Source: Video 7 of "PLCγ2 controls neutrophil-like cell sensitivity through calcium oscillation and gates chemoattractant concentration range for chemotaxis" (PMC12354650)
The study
The authors compare control (CTL) human neutrophil-like HL60 cells, differentiated with DMSO, with HL60 cells in which PLCγ2 is stably knocked down (plcg2kd). They image calcium, Ras and downstream signalling after adding the chemoattractant fMLP, and test chemotaxis.

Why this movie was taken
It follows active Ras in single live cells by confocal microscopy. Top row CTL, bottom row plcg2kd. Columns, left to right: RBD-RFP (red), a probe that binds active Ras; Alexa 488 (green), a dye mixed with the fMLP to show when the stimulus arrives; transmitted light; merge. Cells sit on fibronectin-coated glass. fMLP is added uniformly at time 0, at 0.1 nM according to the main text; the supplement's numbering is inconsistent, so 10 nM is not fully excluded. Printed clocks run from 0 to 45 s (top in minutes, bottom in seconds), in 10 frames. Printed scale bars 10 µm; the two rows are at different magnifications.

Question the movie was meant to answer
Where is the active Ras probe in each cell before and after fMLP arrives, does its distribution or the cell's shape change, and do the two cell types differ?

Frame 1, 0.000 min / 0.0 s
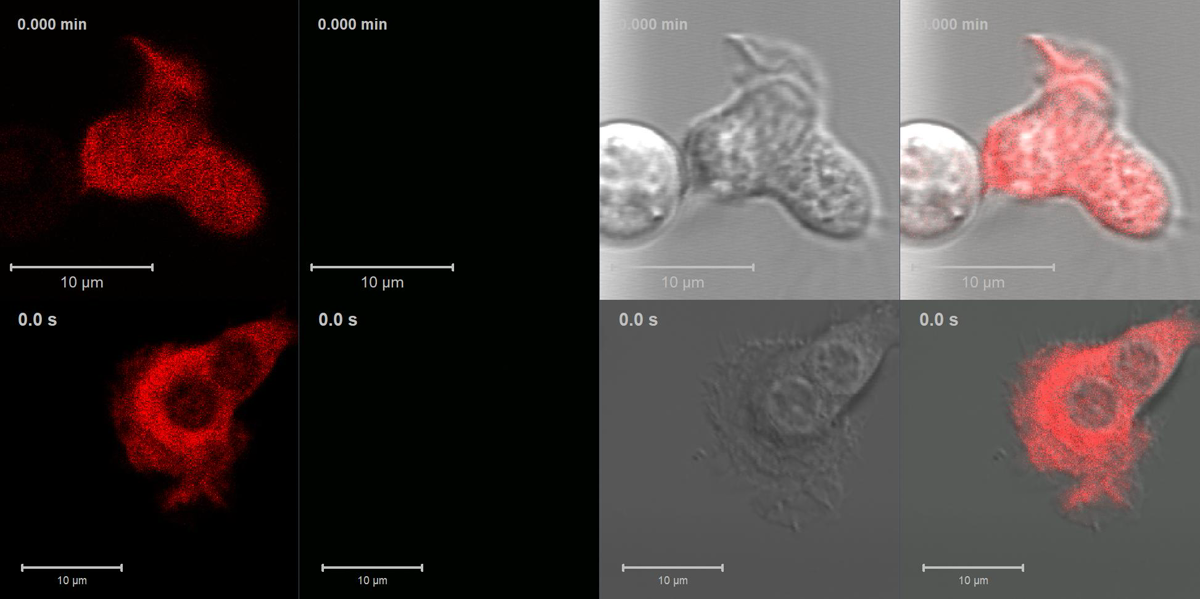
These neutrophil-like cells hunt by chemoattractant: fMLP binds a Gi-coupled receptor, and the released Gβγ signals to Ras and phospholipases. In neutrophils, Ras-GTP promotes PI3K signalling and the actin growth that pushes out a leading edge. PLCγ2 cleaves PIP2 into IP3, which releases calcium, and DAG. Those products can feed both Ras activators and calcium-sensitive Ras GAPs, so losing PLCγ2 could weaken or prolong Ras activity. The RBD-RFP probe tests this by moving from cytosol to membrane where Ras is GTP-loaded.

The stimulus has not arrived, as no Alexa 488 is detectable. The CTL cell is already elongated and irregular, with a narrow projection, so it has some basal shape asymmetry. Its probe fills the body fairly evenly without a convincing membrane rim, and its rounded neighbour carries very little probe. The plcg2kd cell is flatter and spread on fibronectin, with fine spikes along its margin. Its probe is richest around two round, probe-poor nuclear profiles, which may be two lobes or two adjoining cells, and thins toward the edge. That pattern probably reflects cytoplasmic thickness rather than local Ras activation. Neither row shows clear membrane recruitment, and differences in starting shape between single cells cannot yet be attributed to the knockdown.

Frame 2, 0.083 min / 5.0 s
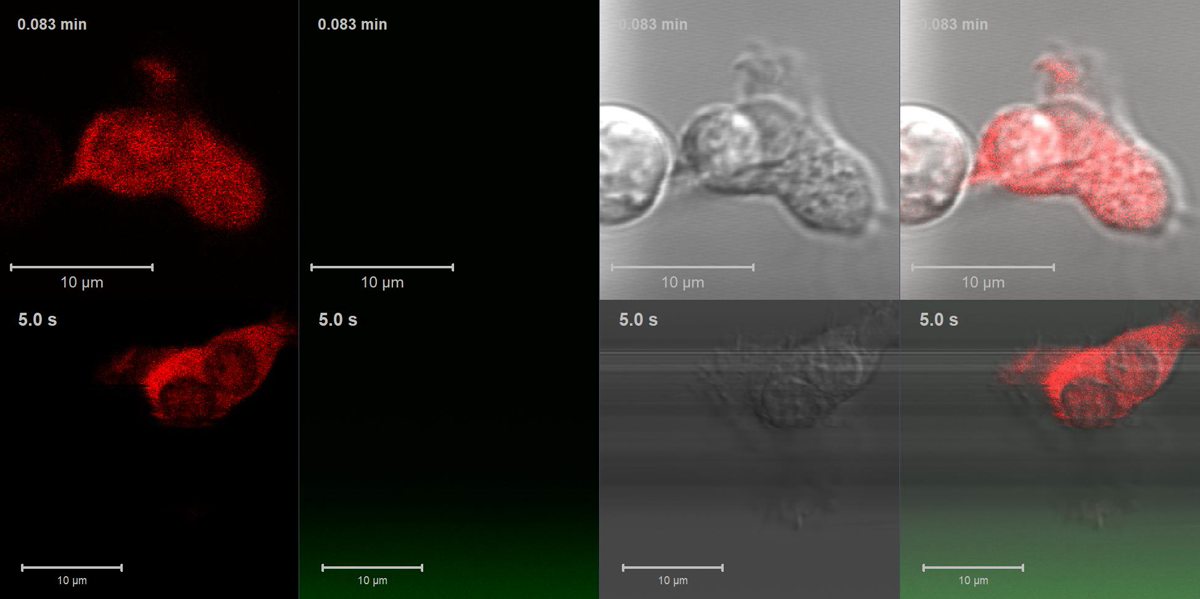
The stimulus is reaching the plcg2kd cell but is not yet detectable at the CTL cell, so the two rows are now at different stages of the response. The Alexa 488 ramp below the plcg2kd cell probably records dye arriving during a single line-by-line scan, rather than a standing fMLP gradient.

The plcg2kd cell's thin spread margin drops out while probe remains around its two nuclear profiles. Genuine withdrawal of the lamella is possible, but the streaked transmitted image suggests that adding fluid shifted focus, leaving the thicker cell centre in view. Dye is absent over most of the scanned cell, so this is weak evidence for an fMLP response, and no membrane rim of Ras-GTP probe appears.

The CTL cell changes shape without detectable dye: much of its narrow projection leaves the imaged plane, and a short probe-filled tip points toward its neighbour. This is probably basal protrusion and retraction, perhaps with some focus change; its probe remains mostly cytosolic.

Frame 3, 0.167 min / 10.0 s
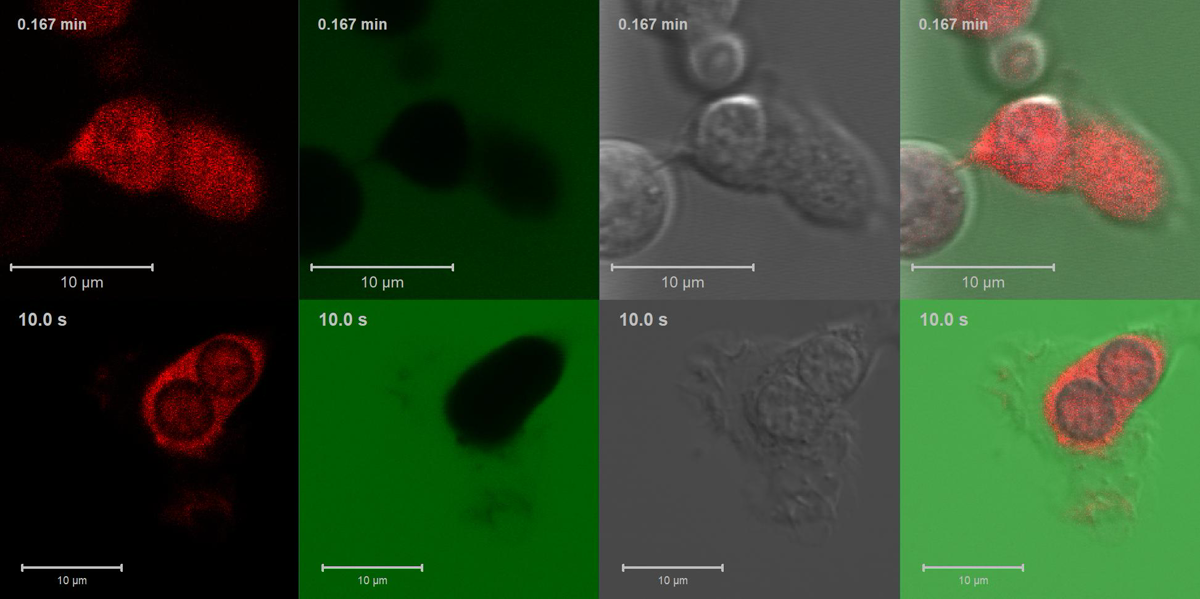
Stimulus has now reached both cell types: Alexa 488 surrounds the cells and is excluded from their interiors, indicating intact membranes. Each cell's whole exposed surface can now bind fMLP, although dye brightness does not give the relative dose between rows.

Neither cell type shows a convincing membrane rim of RBD-RFP. In CTL, the probe still fills the cytosol, with its tip pointing at the neighbour. A clearer waist divides the body into two lobes, through either contraction or a higher optical plane; newly visible neighbours favour some focus change or displacement by the added fluid. Two touching cells also remain possible.

The plcg2kd probe forms a broad cytoplasmic band around both nuclear profiles, too thick to indicate Ras-GTP at the membrane alone. One unbroken dye-excluding outline favours a single cell with two nuclear lobes. Its spread margin persists in transmitted light, with probe-bearing patches, so the earlier dropout was mainly focus rather than full lamellar withdrawal.

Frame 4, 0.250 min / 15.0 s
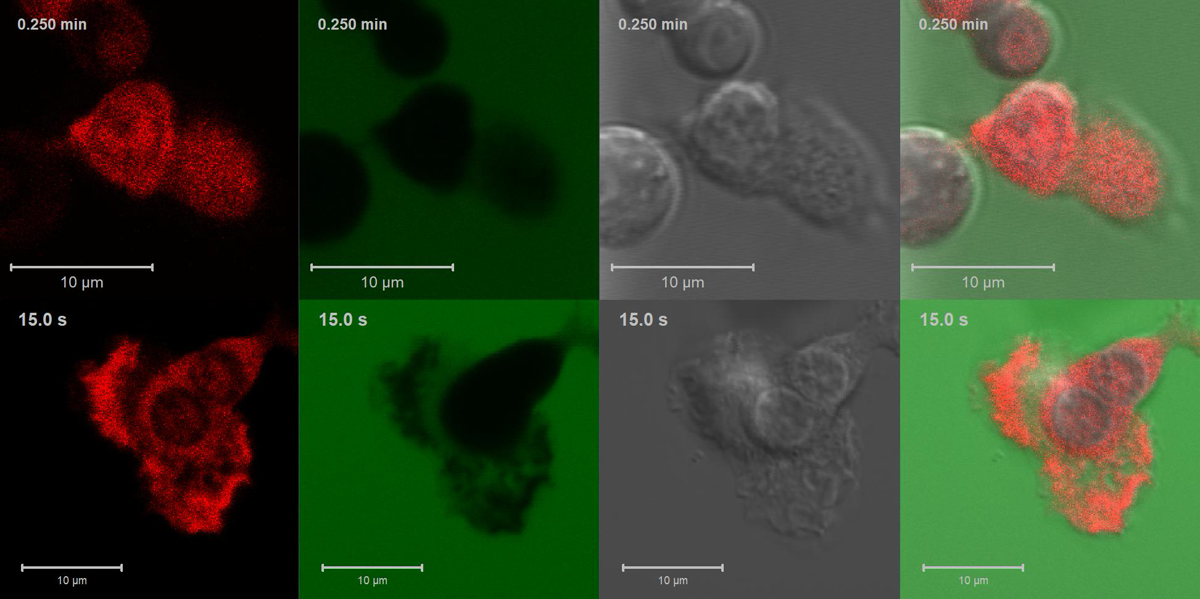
The plcg2kd cell now concentrates RBD-RFP in its spread, ruffled margins, the first pattern here that fits local Ras-GTP rather than cytoplasmic thickness. At time 0 the probe thinned toward the edge; now the two broad fronts flanking the body outshine the cytoplasm around the nuclei, which has dimmed to about half its time-0 level. These fronts exclude Alexa 488 only partly, so they are thinner than the body in this plane yet richer in probe. That favours probe moving from cytosol onto active membrane, probably where Ras–PI3K signalling drives actin-based ruffling, although folded membrane could add signal. Refocusing explains much of the probe's sudden return at the margin, but in transmitted light the outer edge also lies 1–1.5 µm farther out than at 10 s, so part of it is probably real advance. A narrow process at the opposite end also comes back into view.

The CTL probe stays largely cytosolic. One lobe is more angular, with a clearer nuclear outline and at most a faint edge, while the other blurs, again suggesting a focus shift. So far the knockdown cell shows the stronger peripheral recruitment, but this is one cell each.

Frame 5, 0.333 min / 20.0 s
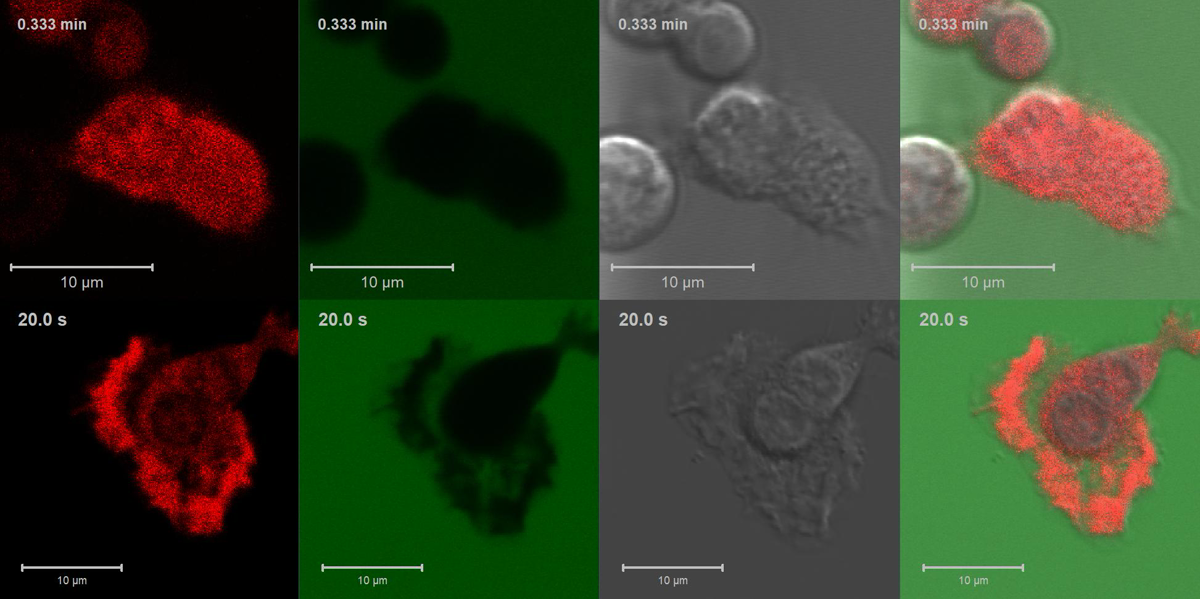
The plcg2kd cell is shifting more RBD-RFP from its cytosol into its ruffled margin, which strengthens the case for Ras activation there. The separate fronts now form a nearly continuous, brighter arc around one side of the body, while the probe around the two nuclear profiles dims further. The dye-excluding body keeps nearly the same outline as 5 s ago, so refocusing explains this exchange less well than membrane recruitment. The arc sits apart from the body, with dye filling part of the gap, as expected for raised ruffles, whose folded membrane may add signal. The process at the opposite end stays dimmer, so uniform fMLP is producing a one-sided response, probably amplified by Ras–PI3K–actin feedback. Weaker calcium-dependent Ras GAP activity without PLCγ2 could contribute, but is not tested here.

The CTL probe still fills the cytosol, without a convincing rim. Its two lobes now appear as one broad body, probably through spreading or a lower optical plane, making the earlier waist doubtful as a contraction.

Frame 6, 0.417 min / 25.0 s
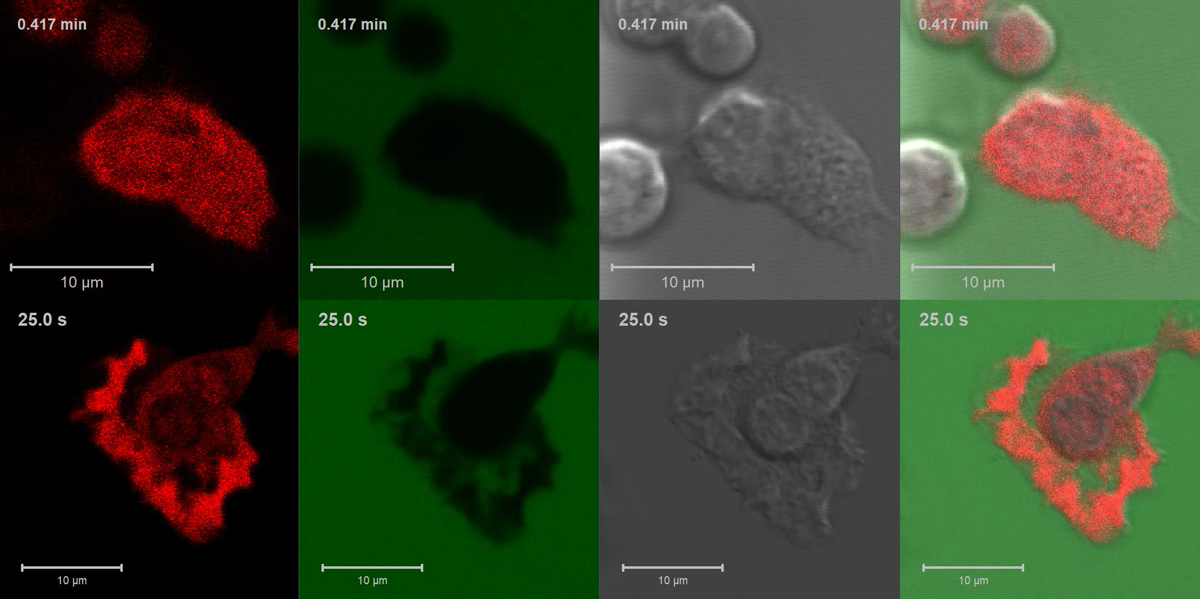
The plcg2kd cell is holding its one-sided Ras response while remodelling the ruffles that carry it. RBD-RFP stays concentrated in the margin, and the cytoplasm around the nuclei stays dim, so most of the shift out of the cytosol seems to have happened by 20 s. The arc breaks into narrower, scalloped lobes with deeper notches, and a fine spike projects from its outer side. This fits local actin growth and folding or withdrawal between active patches, probably with Ras–PI3K feedback sustaining each patch. The lobes now exclude Alexa 488 more sharply, so thicker ruffles in this plane may add to their brightness. The body excludes dye even more completely yet carries less probe, so thickness alone still does not explain the enrichment.

The CTL cell keeps its probe mostly cytosolic, with at most a faint edge. Its end facing the neighbour rounds up while the opposite end tapers, probably a modest shape change or focus shift without clear Ras polarity.

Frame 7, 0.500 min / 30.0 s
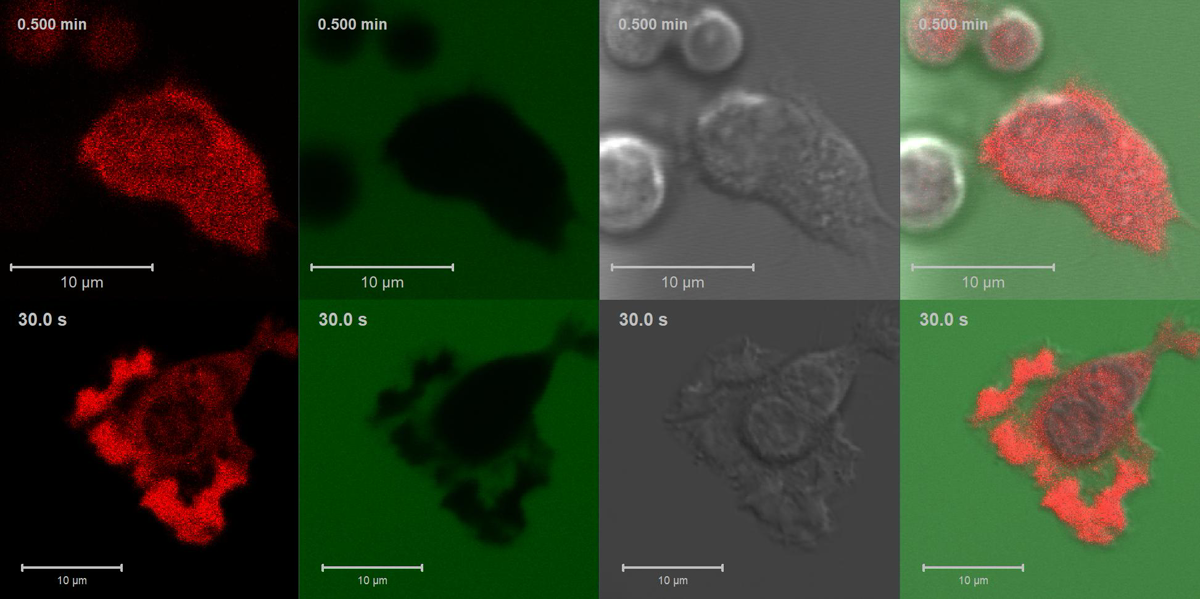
The plcg2kd cell is breaking its one continuous Ras-active front into separate patches, while its overall one-sidedness persists. RBD-RFP drops out of the links between lobes and stays bright in two patches beside the body and a larger one at the base. Alexa 488 now fills those gaps, so the ruffles there have flattened or left this plane, and lost thickness explains part of the lost signal. Transmitted light still shows ruffled sheet spanning much of the margin, which argues against wholesale retraction. Competing patches that each sustain their own Ras–PI3K–actin feedback could produce this pattern, though that is a guess. The cytoplasm around the nuclei stays dim, so the probe shows no clear return to the cytosol and the response has not visibly switched off.

The CTL cell roughens its margin with short spikes and deepens the indentation on one side, suggesting modest actin remodelling. Its probe still fills the cytosol around a dimmer nucleus, without a convincing Ras-GTP rim.

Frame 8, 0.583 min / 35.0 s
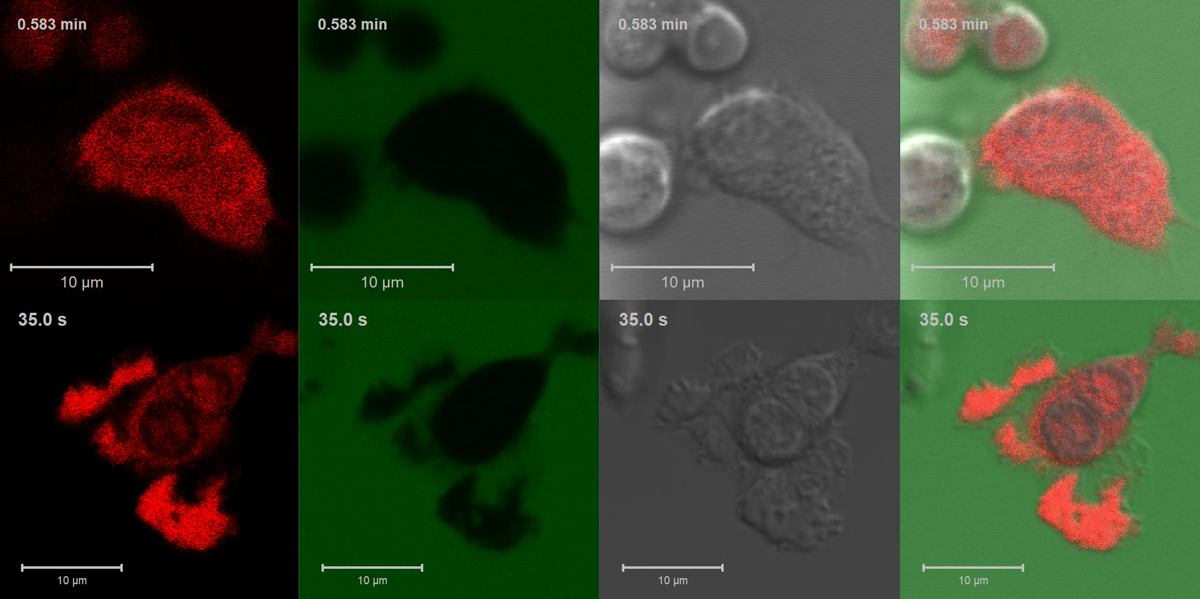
The plcg2kd cell is concentrating its Ras response into fewer, more compact patches and starting to withdraw the spread sheet between them. The basal patch fills in from a notched band to a broader block, still notched toward the body, the paired patch beside the body shifts outward by about 1 µm, and the smaller patch nearest the body shrinks. That suggests some Ras–PI3K–actin sites are still pushing ruffles out while others fade, perhaps by competing for shared components.

In transmitted light the nearly straight margin that joined the outer and basal fronts at 30 s has bent in toward the body, so sheet there has really retracted. Elsewhere the patches are not detached fragments: thin ruffled sheet remains beside the body and around the basal patch, where RBD-RFP is now nearly absent and Alexa 488 fills in. The body's dye-excluding outline barely changes, so thinning and retraction explain the gaps better than a focus shift. Perinuclear probe is at most slightly clearer, weak evidence of return to the cytosol.

The CTL cell smooths its outer margin, and its tapered end becomes blunter, but its probe remains cytosolic without a convincing Ras-active rim.

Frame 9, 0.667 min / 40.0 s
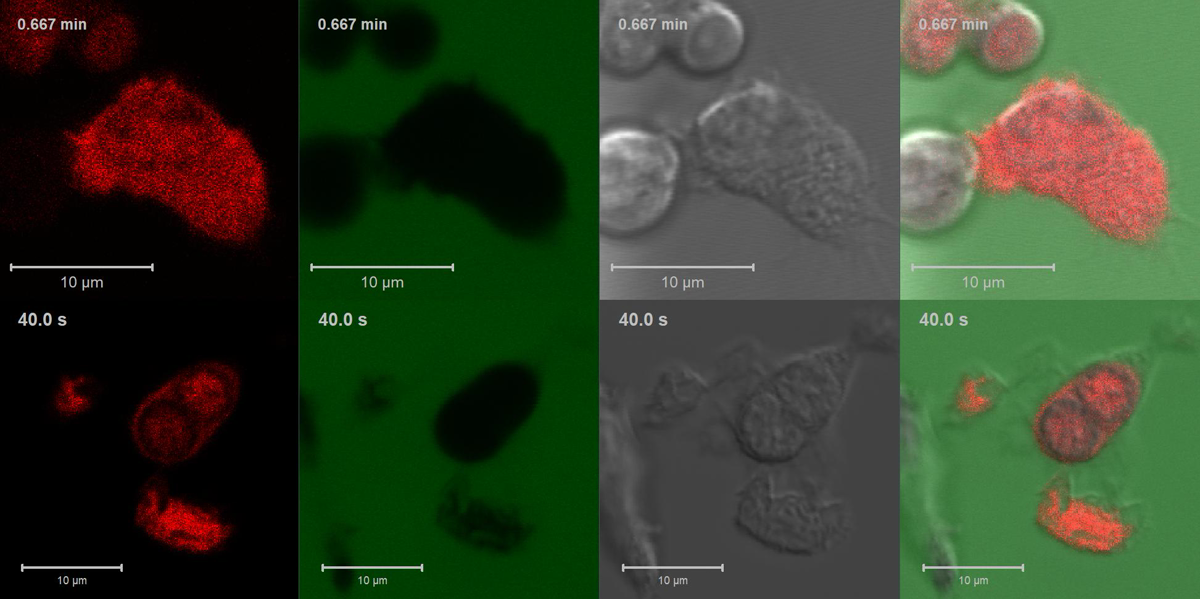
The plcg2kd cell still carries Ras-probe-rich ruffles apart from its body, but this interval probably shows a higher optical plane more than a collapse of the response. The body's dye-excluding outline shrinks by about 30% to a smooth, compact oval, much as at 10 s, and the opposite process and two flanking patches lose RBD-RFP together, while transmitted light still traces the process and sheet out of focus. The basal patch and a remnant of the outer patch stay brighter than most of the body, so these ruffles probably rise highest. Some real flattening or Ras switch-off is possible, but cannot be measured here.

The cytoplasm shows as a thin, dim probe rim squeezed between nucleus and membrane. In the similar view at 10 s it outshone both nuclear profiles; now the profile nearer the process outshines it, while nuclear probe has changed much less. The nuclear RBD-RFP probably exchanges slowly, so it stays behind while recruitment to the ruffles drains the cytosol, which supports a real loss of cytosolic probe.

The CTL cell extends a small, spiky tip against its neighbour and rounds its opposite end, modest remodelling with the probe still mostly cytosolic and no convincing Ras-GTP rim.

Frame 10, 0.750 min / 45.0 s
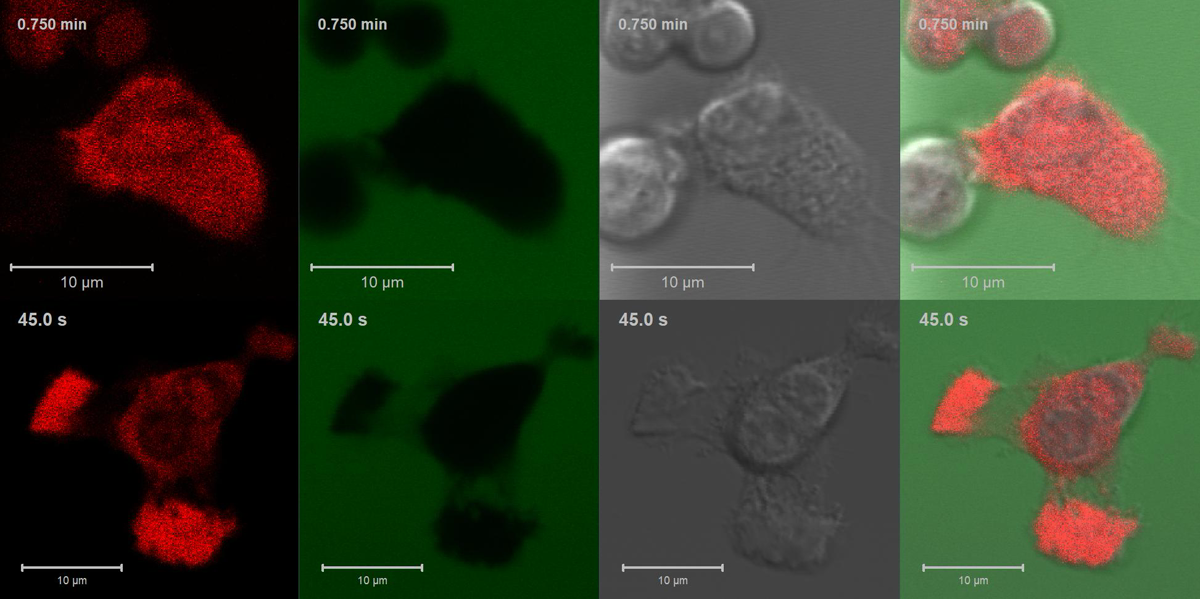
The plcg2kd cell has consolidated its Ras response into two solid, advancing pads while withdrawing most of the spread sheet between them. The body's dye-excluding outline returns to its 35 s size, so the two times can be compared: the outer pad's edge lies 2–3 µm farther out, the basal pad's about 1.6 µm, and the nuclei have moved nearly 1 µm toward this side. The process at the opposite end also reappears, much dimmer. The outer and basal patches had therefore mostly left the imaged plane at 40 s. The smaller patch near the body and the inner half of the outer one do not come back, so those sites have probably switched off or folded away. Sheet on the flank beyond the basal pad is reduced to fine spikes, while faint, probe-poor strands and sheet still join the pads to the body.

The body excludes Alexa 488 at least as fully as the pads yet carries less probe, again favouring recruitment over thickness alone. The pads are probably protrusive fronts sustained by Ras–PI3K–actin feedback, and the nuclear shift suggests the body is being drawn after them.

The CTL cell changes shape only slightly, with probe still cytosolic around a dimmer nucleus and no convincing rim. The pair fits PLCγ2 normally restraining Ras, but one cell each, with different starting shapes, cannot establish it.

